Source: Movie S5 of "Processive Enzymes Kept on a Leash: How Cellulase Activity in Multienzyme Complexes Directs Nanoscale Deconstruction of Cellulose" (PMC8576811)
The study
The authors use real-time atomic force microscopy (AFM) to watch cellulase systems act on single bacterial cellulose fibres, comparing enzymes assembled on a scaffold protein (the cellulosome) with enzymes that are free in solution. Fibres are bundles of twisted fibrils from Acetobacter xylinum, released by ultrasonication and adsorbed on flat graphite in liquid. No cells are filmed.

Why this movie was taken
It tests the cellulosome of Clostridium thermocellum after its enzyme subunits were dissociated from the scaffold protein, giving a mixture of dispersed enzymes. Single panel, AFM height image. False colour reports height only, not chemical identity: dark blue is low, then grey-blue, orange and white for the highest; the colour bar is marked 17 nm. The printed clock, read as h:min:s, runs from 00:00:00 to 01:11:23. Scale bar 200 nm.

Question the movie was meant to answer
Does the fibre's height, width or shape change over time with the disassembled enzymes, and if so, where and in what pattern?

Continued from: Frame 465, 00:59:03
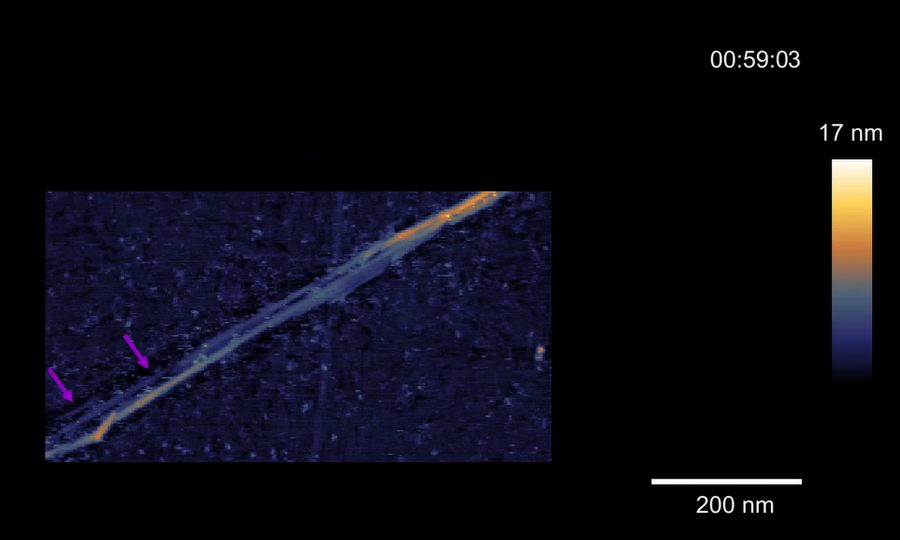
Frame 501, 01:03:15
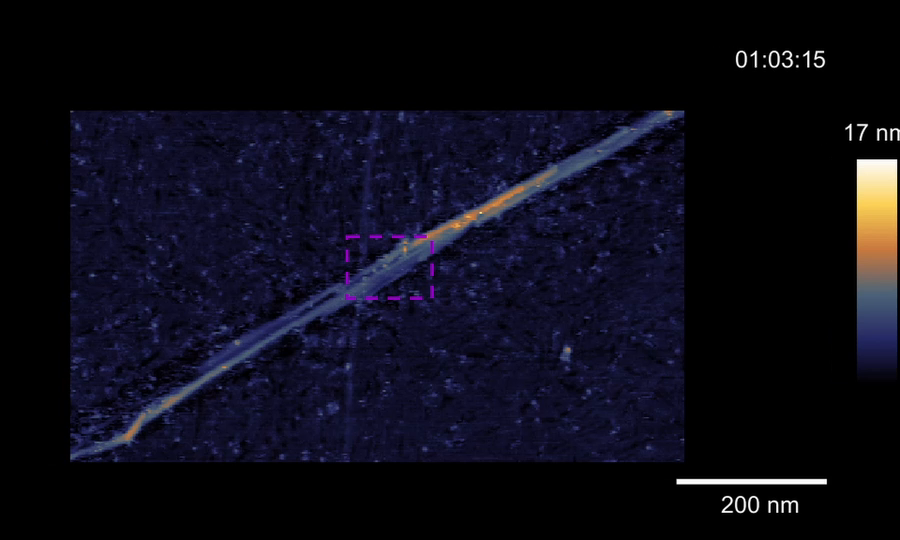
The dispersed enzymes have probably removed the thin outer strand at the edge of the far ribbon. It is still there at 00:59:33, but by 01:02:46 it is no longer distinct along the roughly 110 nm between the arrows and some way to either side, perhaps 150 nm in all, and it stays missing at 01:03:15. The raised strand beside it keeps its tall bend without obvious widening, and no displaced fibril lies along the lost stretch, although streaky material remains near its far end. Digestion of an exposed fibril, attacked from an end or cut by endoglucanases, therefore fits better than the settling I considered earlier, though the tip could have swept away a cut piece. The loss falls in a gap of about three minutes, so its direction and rate are unknown.

Closer to the twist the outer strand persists, with small spots that may be bound enzymes. In the authors' box a tall spot stands just beyond the shortened ridge, possibly enzymes or a frayed end. The ridge and its thinned far side change little, and the fibre stays continuous.

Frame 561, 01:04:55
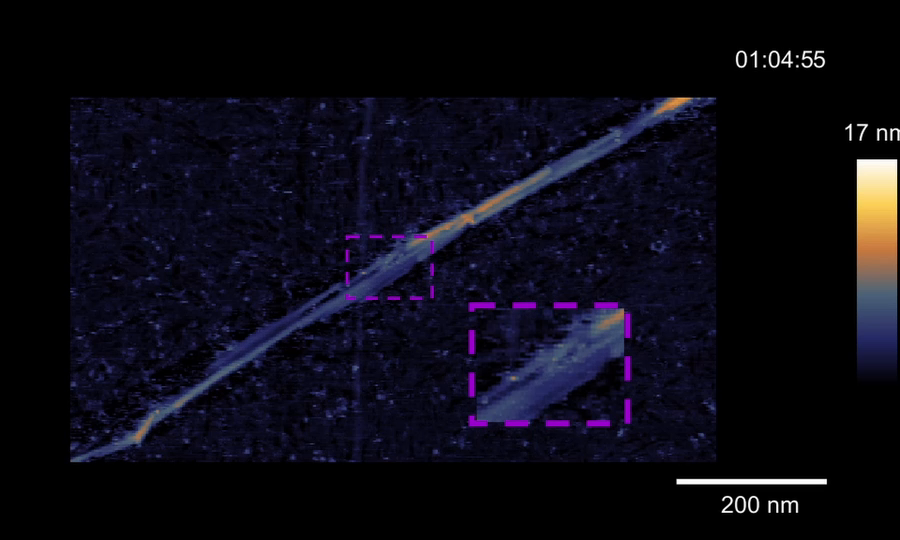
The dispersed enzymes probably rebind or shift along the loosened strand at the twist without yet removing a clear length of it. The tall spot just beyond the shortened ridge stays put from 01:03:15 to 01:03:43, then shrinks by 01:04:12 to a small bump at the ridge's tip. At that time another faint bump sits roughly 60 nm farther out along the same strand, and at 01:04:55 a more distinct spot stands there. Because a remnant stays behind when the outer bump appears, release and binding at a new site fits better than one cluster running the distance. The strand between the two positions is ragged but keeps no clear gap.

Two bright bumps on the crest at 01:04:12 have vanished by 01:04:55. The crest and the layer beyond it then stand close to where they were at 01:03:15, so this looks like protein binding and leaving rather than further stripping. The distant kink, back in view, remains tall. The fibre remains continuous.

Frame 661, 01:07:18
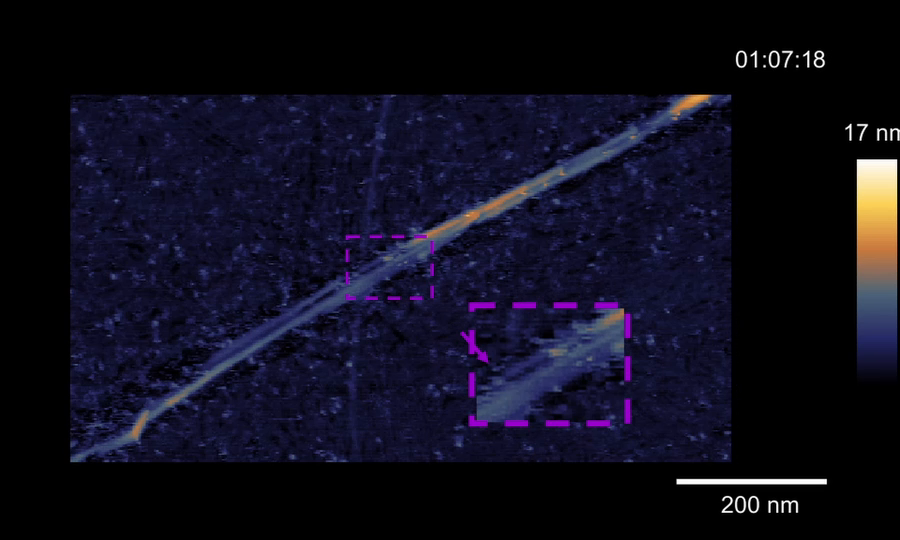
The dispersed enzymes are probably removing a low strand along one edge of the loosened ribbon, starting at the compact ridge and working outward. The authors' arrows at 01:05:52, 01:06:21 and 01:06:50 follow that edge, stepping roughly 55 nm away from the ridge in 58 seconds, about 1 nm/s. The strip there, about 2 nm tall before, is down to roughly 1.3 nm by 01:07:18, and the edge of the fibre has drawn in by several nanometres. Exoglucanases following a free end would fit, although a loose strand could also have been peeled by the tip.

On the opposite edge, the outer strand beside the last arrow now looks thinner and lower, which is a single scan so far. Tall spots come and go: the one on that strand is gone by 01:05:23, a pair stands nearer the ridge at 01:05:23–01:05:52, others lie farther out at 01:06:21 and 01:06:50, and at 01:07:18 one stands roughly 45 nm from the ridge's end. This order shows no steady travel in one direction, so rebinding fits better than a single processive cluster.

The crest and the layer beyond it stay about as tall and as long (roughly 130 nm) through these scans. Bumps at the layer's end change between scans without retreat, probably brief binding or a lifting frayed tip. The neck beside the kink remains unbroken.

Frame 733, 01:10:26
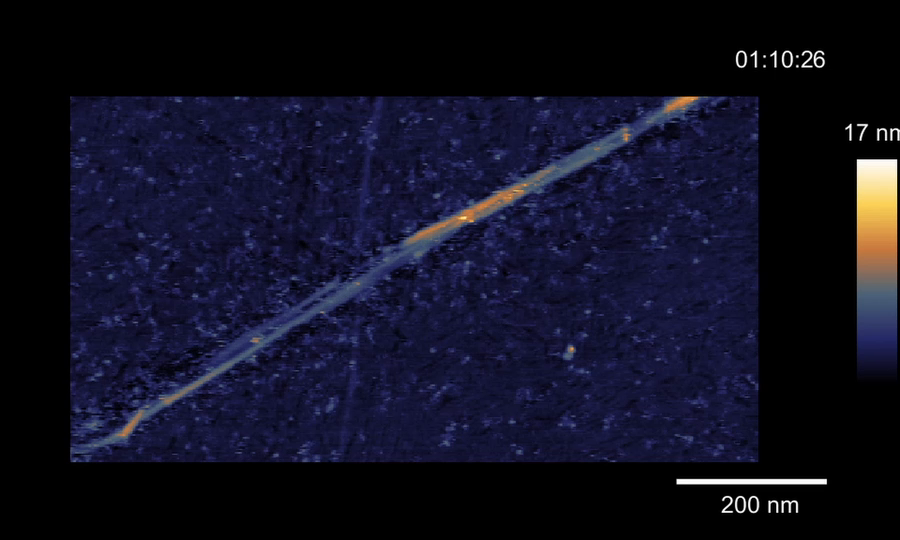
The dispersed enzymes are probably digesting the loosened outer strand at the twist from its end back towards the compact ridge, the opposite direction from the loss on the other edge. The authors' arrows follow a ragged, low end that shifts ridgeward by roughly 45–50 nm between 01:07:18 and 01:08:16, about 0.8 nm/s, leaving a blunt stub beside the ridge. From 01:09:28 to 01:10:26 only a small bump is left of the stub, and the ridge opens into a narrower, smoother ribbon. The steady direction and lasting loss fit exoglucanases working inward from a free end and strengthen the local loss I held loosely at 01:07:18. The frayed end changes shape between scans, so the tip may have helped remove loosened chains. The strip on the other edge also keeps falling, to about 1 nm.

A tall spot farther out on the ribbon lasts about three scans, to 01:09:28, and then goes, while another appears farther away by 01:10:26, consistent with brief binding. A bump persists where the thinned stretch meets the neck, without a break. The outer part of the crest-side layer looks lower now, but only in one scan.

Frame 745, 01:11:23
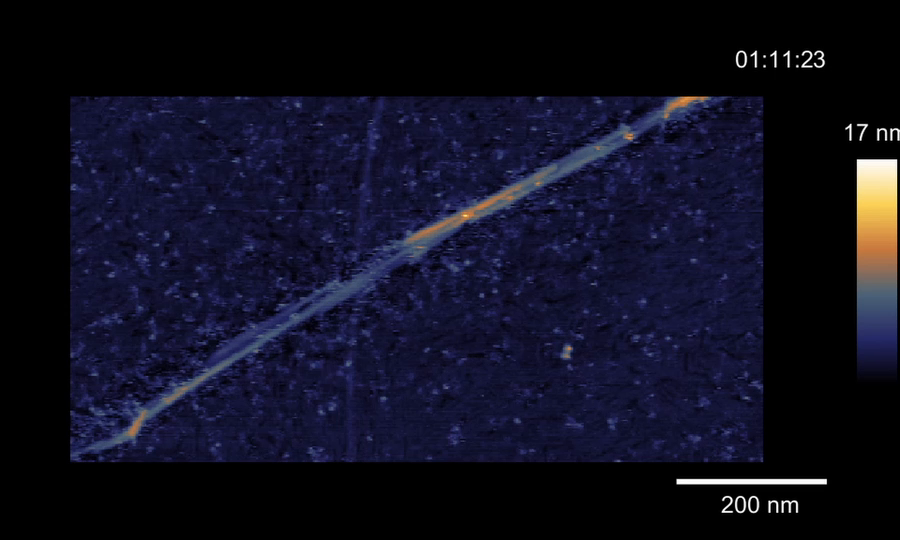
The dispersed enzymes probably go on binding briefly, with no clear new loss in this last minute. The tall spot on the far ribbon is gone by 01:10:54, when a small one stands on the raised strand roughly 60 nm nearer the twist; that too has faded by 01:11:23. Rebinding fits better than travel, because the strand stays unbroken. The small bump left of the stub beside the ridge's end is still visible in both later scans, so a remnant of the strand or bound protein persists there.

The crest-side layer still ends about 130 nm out, with its outer part low, which modestly supports earlier thinning. The kink, neck and far bend persist.

Over 71 minutes, the clearest lasting losses are the tall ridge beside the twist, which falls from about 13.6 to 4 nm, the raised layer between crest and kink, a crest lowered from about 14.5 to 8–9 nm, and the raised and outer strands of the ribbon. The dispersed enzymes therefore probably stripped exposed fibrils locally and intermittently, and the fibre keeps a little under half of its starting cross-section. It never broke, and without an enzyme-free control some loss could reflect tip displacement.

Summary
Cellulose chains packed in crystalline fibrils are accessible only at surfaces, ends and defects. Without their scaffold, the enzymes must each reach those sites by diffusion: endoglucanases can cut chains inside, and exoglucanases can run inward from ends.

At 00:00:00 the fibre is a tall, compact ridge opening at a twist into a broad ribbon. Particles, probably adsorbed enzymes, accumulate on the graphite by about 00:15. From 00:16 to 00:21 the end of one raised ribbon strand retreats in two bursts of about 50 nm. The ridge beside the twist falls from about 13.6 to 7.8 nm by 00:31. Between 00:31 and 00:42, the ridge beyond the crest loses its raised layer. The remaining layer shortens from about 180 to 130 nm and then stalls. The crest falls gradually, from about 14 nm at 00:29 to 9.6 nm at 00:57, and an outer strand of the far ribbon disappears between 00:59:33 and 01:02:46. At the twist, one edge strand is lost outward at 01:05:52–01:06:50 and the opposite one retreats toward the ridge at 01:07:18–01:08:16. By 01:11:23 the fibre is thinner and lower but unbroken. This probably reflects intermittent stripping of exposed fibrils.

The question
Yes, the fibre loses height and width along most of its length and simplifies in shape, but it neither breaks nor opens into widely separated fibrils. Its mean cross-section is about 82% of the starting value at 00:20–00:29, 59% at 00:36 and 46% at 00:58, and then hardly changes. A sharper tip around 00:31–00:40 adds slightly to the apparent narrowing, but the losses remain afterwards, and a tall particle on the graphite keeps its height throughout. Loss is patchy, concentrated on raised layers, outer edges and loosened ends.

Mechanism remains open: no enzyme is identified, there is no enzyme-free control, scans shift, and the tip may remove loose fibrils. The companion movies support the pattern. A second fibre with the same preparation also thins lengthwise, although its thinnest stretch is finally lost; free fungal cellulases thin a fibre similarly; and the intact cellulosome breaks a fibre into short pieces over three hours. With one or two fibres each, the scaffold's effect is suggested, not proved.

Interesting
1. Tall segments survive at the kink and far bend while neighbouring stretches thin. Tight twists may shield chains, yet the crest and the ridge at the first twist did erode, so height alone does not protect. Persistence is clear, protection is a guess. Test: map twist before adding enzymes and compare local loss across many fibres.

2. The crest-side layer shortens quickly, then holds near 130 nm for about 35 minutes while losing some 2 nm in height. Its end may meet a crystal defect, a twist or stalled enzymes, while attack continues from above. I am moderately sure of the stall, unsure of its cause. Test: add fresh endoglucanase, or wash off bound enzymes and resupply them.

3. Many tall spots last one to three scans and leave no detectable loss, whereas some losses occur without a tracked spot. Much binding may be unproductive, or single-layer removal may fall below detection. In a fungal exoglucanase tracked on cellulose, only about 10% of molecules moved processively, with binding lasting one to three minutes [PMC8390518]. Turnover is fairly clear here, but the spots' identity is not. Test: combine labelled or catalytically inactive enzymes with faster AFM, and image enzyme-free fibres to measure tip damage.

